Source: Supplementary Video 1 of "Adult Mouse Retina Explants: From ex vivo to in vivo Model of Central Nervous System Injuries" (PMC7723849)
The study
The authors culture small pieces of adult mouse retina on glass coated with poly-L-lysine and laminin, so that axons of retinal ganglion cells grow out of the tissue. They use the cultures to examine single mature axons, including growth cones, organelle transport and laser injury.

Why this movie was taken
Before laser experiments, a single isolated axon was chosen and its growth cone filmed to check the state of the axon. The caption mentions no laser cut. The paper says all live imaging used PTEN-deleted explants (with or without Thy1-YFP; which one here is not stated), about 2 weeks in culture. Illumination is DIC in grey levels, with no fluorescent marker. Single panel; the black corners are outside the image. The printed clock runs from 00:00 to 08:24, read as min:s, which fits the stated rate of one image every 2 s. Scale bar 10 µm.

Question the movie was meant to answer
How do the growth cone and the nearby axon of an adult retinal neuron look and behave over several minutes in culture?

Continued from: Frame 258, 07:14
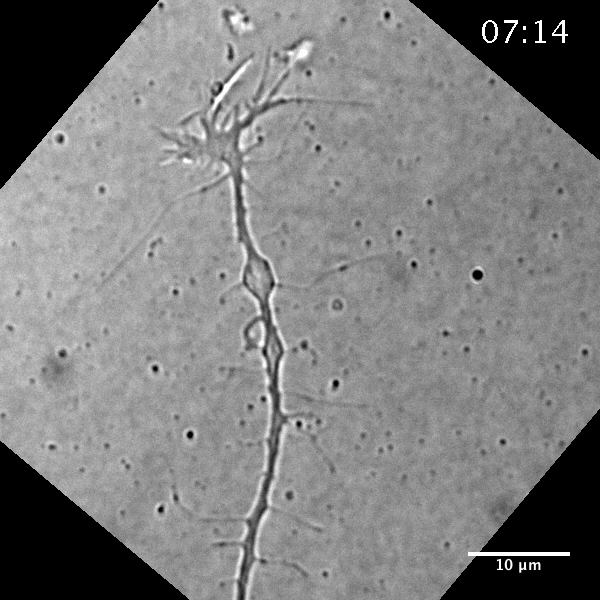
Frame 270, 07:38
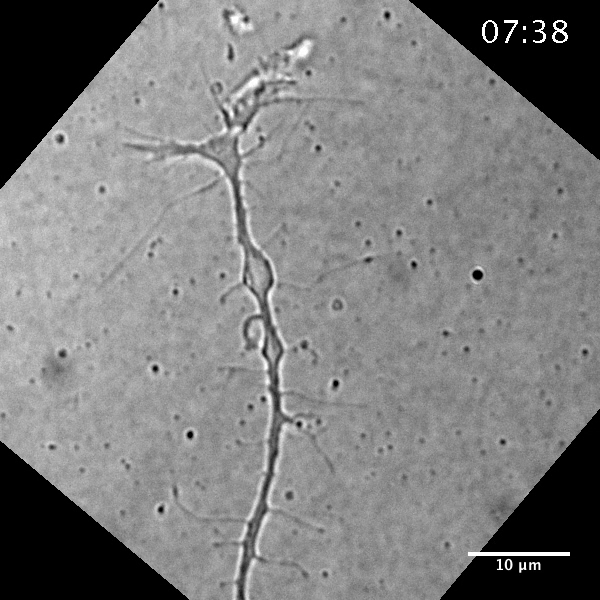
The growth cone pulls its flank fan together into one long sideways arm, the strongest candidate for a turn so far. Until 07:18 the spikes are splayed and partly refractile; by 07:26 they gather around a narrower stem, and their tips end 3–4 µm farther out. The neck now curves smoothly into this tapered arm, probably because it is anchored and under tension, with actin assembly and redistributed web lengthening it. The flank did not lose its grip as I anticipated at 07:14, though microtubule entry remains unseen.

The front goes the other way. The refractile rod fades by 07:22 into thin spikes, then between 07:30 and 07:34 these draw toward the opposite arm and crumple into ruffles reaching toward the stationary refractile body. A refractile band now crosses that arm's base, suggesting the membrane is lifting or folding there, yet its long tip withdraws only slightly.

On the swelling's filopodium, the bead slides another 2 µm toward the shaft and fades, while a new bead appears near the tip at about 07:20. Beads there form and travel repeatedly. The swelling elongates again, so its rounding was reversible. The neck and older shaft hold, leaving the turn uncommitted.

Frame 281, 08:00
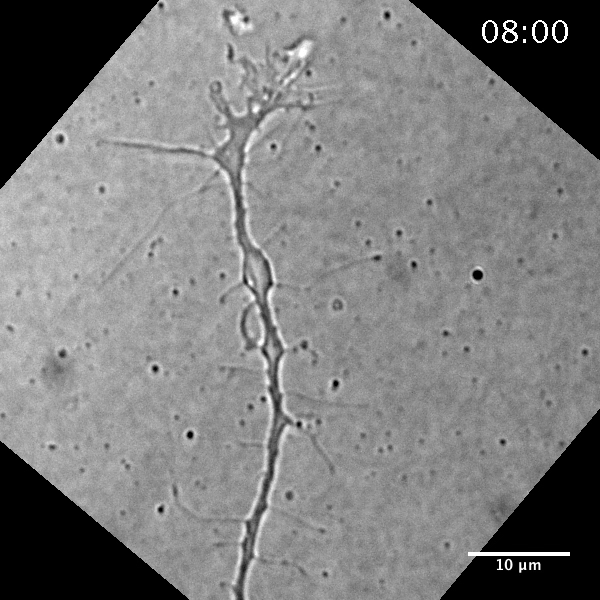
The growth cone moves its bulk from the sideways arm back to the front, so the turn I favoured at 07:38 is losing ground. The sideways arm's spikes gather into a single strand while its broad base narrows, yet its tip gains 2–3 µm. It is probably still anchored and drained of cytoplasm, lengthening as a filopodium.

At the front, the refractile band clears by 07:42, and by 07:52–07:56 the ruffles largely flatten into webbed spikes, one strand reaching the refractile body. The trunk fills in beneath them, carrying its wide region about 2 µm forward and curving smoothly into the opposite arm. This fits resettling on laminin with cytoplasmic inflow; earlier gains like this reversed.

A neck spike loses a dark particle, which jumps about 1 µm outward by 07:56. Released tension could explain this, but the swelling filopodium's bead jumps similarly, so a fluid nudge is possible. The rear loop elongates; the older shaft holds.

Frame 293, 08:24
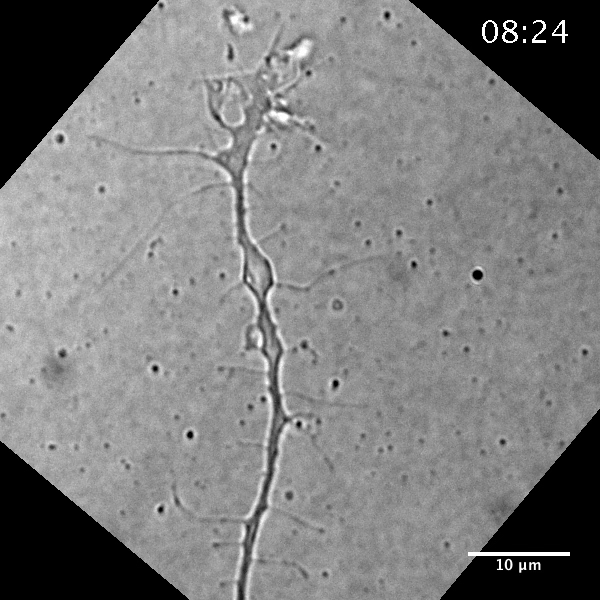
The growth cone ends the recording with its strongest forward filling yet, along a middle course rather than into the opposite arm I described at 08:00. By 08:12 that arm lifts into a refractile rod; it then swings rearward, splits and crumples, probably losing adhesion under tension. The trunk broadens straight ahead, carrying its wide region about 4 µm farther, and a thin spike passes the refractile body. Cytoplasmic inflow plus unfolded membrane fits this better than actin growth alone, but earlier gains reversed and microtubules remain unseen.

On the other flank, an arm and fine strand arch around an opening, with the round particle still in place. The sideways arm bows yet gains about 1 µm, so it remains a filopodium under low tension.

The swelling's filopodium carries its newer bead 4–5 µm shaftward, mostly within 12 s, while its faded middle becomes continuous, suggesting membrane or cytoplasm redistributing along it. The rear loop shortens again.

Throughout, this adult axon probed vigorously while its older shaft stayed intact. The parallel-sided neck ahead of the fixed swelling has lengthened, unevenly, from about 3 µm at 00:30 to about 7 µm, near 0.5 µm per minute. That points to slow net consolidation behind a front that keeps reversing, though its permanence is untested.

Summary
The growth cone of this regrowing adult axon repeatedly extends, folds and releases protrusions ahead of a stable shaft. In growth cones generally, actin assembly pushes the edge outward, myosin-driven rearward flow pulls on integrin–laminin contacts, and microtubules invade protrusions that hold. None of these molecules is labelled here. The cone starts as a slender tip with a few spikes (00:00) and opens into a fork (01:14). One arm collapses within 6 s (01:46), that side rebuilds while a refractile fold sweeps back down the neck (02:22), and it later spreads a fan (03:34). The arms join into a thicker trunk (05:14), the front spike loses its hold (05:38), and a new arm forms opposite (05:48). A T-shaped front (06:36), a flat palm (06:54) and a possible sideways turn (07:38) follow, before the trunk fills along a middle course (08:24). Behind this, the parallel-sided neck ahead of the fixed swelling lengthens from about 3 µm at 00:30 to about 7 µm, slipping back to about 4 µm near 03:08. The average is near 0.5 µm per minute, which single intervals hid.

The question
The growth cone changes shape within seconds, while the nearby axon remains continuous, without progressive beading, and keeps a nearly constant course. Filopodia also line the shaft, and the swelling and side loop behind the cone change shape reversibly. The movie answers the question clearly for this one axon's appearance and local behaviour: compare 00:00, 03:08, 05:14, 06:36 and 08:24. It answers only partly for growth. Slow net advance is likely from the neck's lengthening, but the last trunk filling has no later frames to test whether it lasts. The axon looks healthy, but its transport, cytoskeleton and typicality for adult retinal neurons remain untested.

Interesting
1. The growth cone appears to store membrane in refractile folds and release it quickly: about 3 µm in 4 s at 04:44–04:48, and a new arm at 05:38–05:48. Folds also travel rearward, one at about 12 µm per minute after 02:22. Actin-rich spots move about as fast in this study's Lifeact movie of another axon, so the folds may contain actin. Sensory growth cones can lift lamellipodia off the substrate, and their rearward flow is about 5 µm per minute [PMC4713067]. Weak adhesion with recoil and unfolding could explain the fast steps. I am moderately sure; local lifting could mimic lengthening. Fast 3D imaging of membrane and actin, with varied laminin or myosin inhibition, would test it.

2. Beads form repeatedly near the tip of the swelling's long filopodium and slide shaftward, from about 04:30, 05:00, 06:52 and 08:12, at roughly 8–10 µm per minute in two runs and 4–5 µm in the last 12 s or so. One merged bead instead moved outward about 3.5 µm in 8 s (06:22–06:30). The movements are clear, their cause is not. Both directions and these speeds make simple actin flow unlikely; a membrane or cytoplasmic wave, or motor cargo, could do it. Membrane, organelle and actin labels could separate these.

3. The swelling stays in place as the cone moves forward, and may be a remnant of an earlier cone or a future branch site. In the Lifeact movie of another axon, the cone body rounds into a similar swelling with a side loop while a new front pulls ahead on a thin neck. That makes a left-behind cone body more likely, but its formation was not filmed here. Hours-long imaging with microtubule and actin labels would test it.

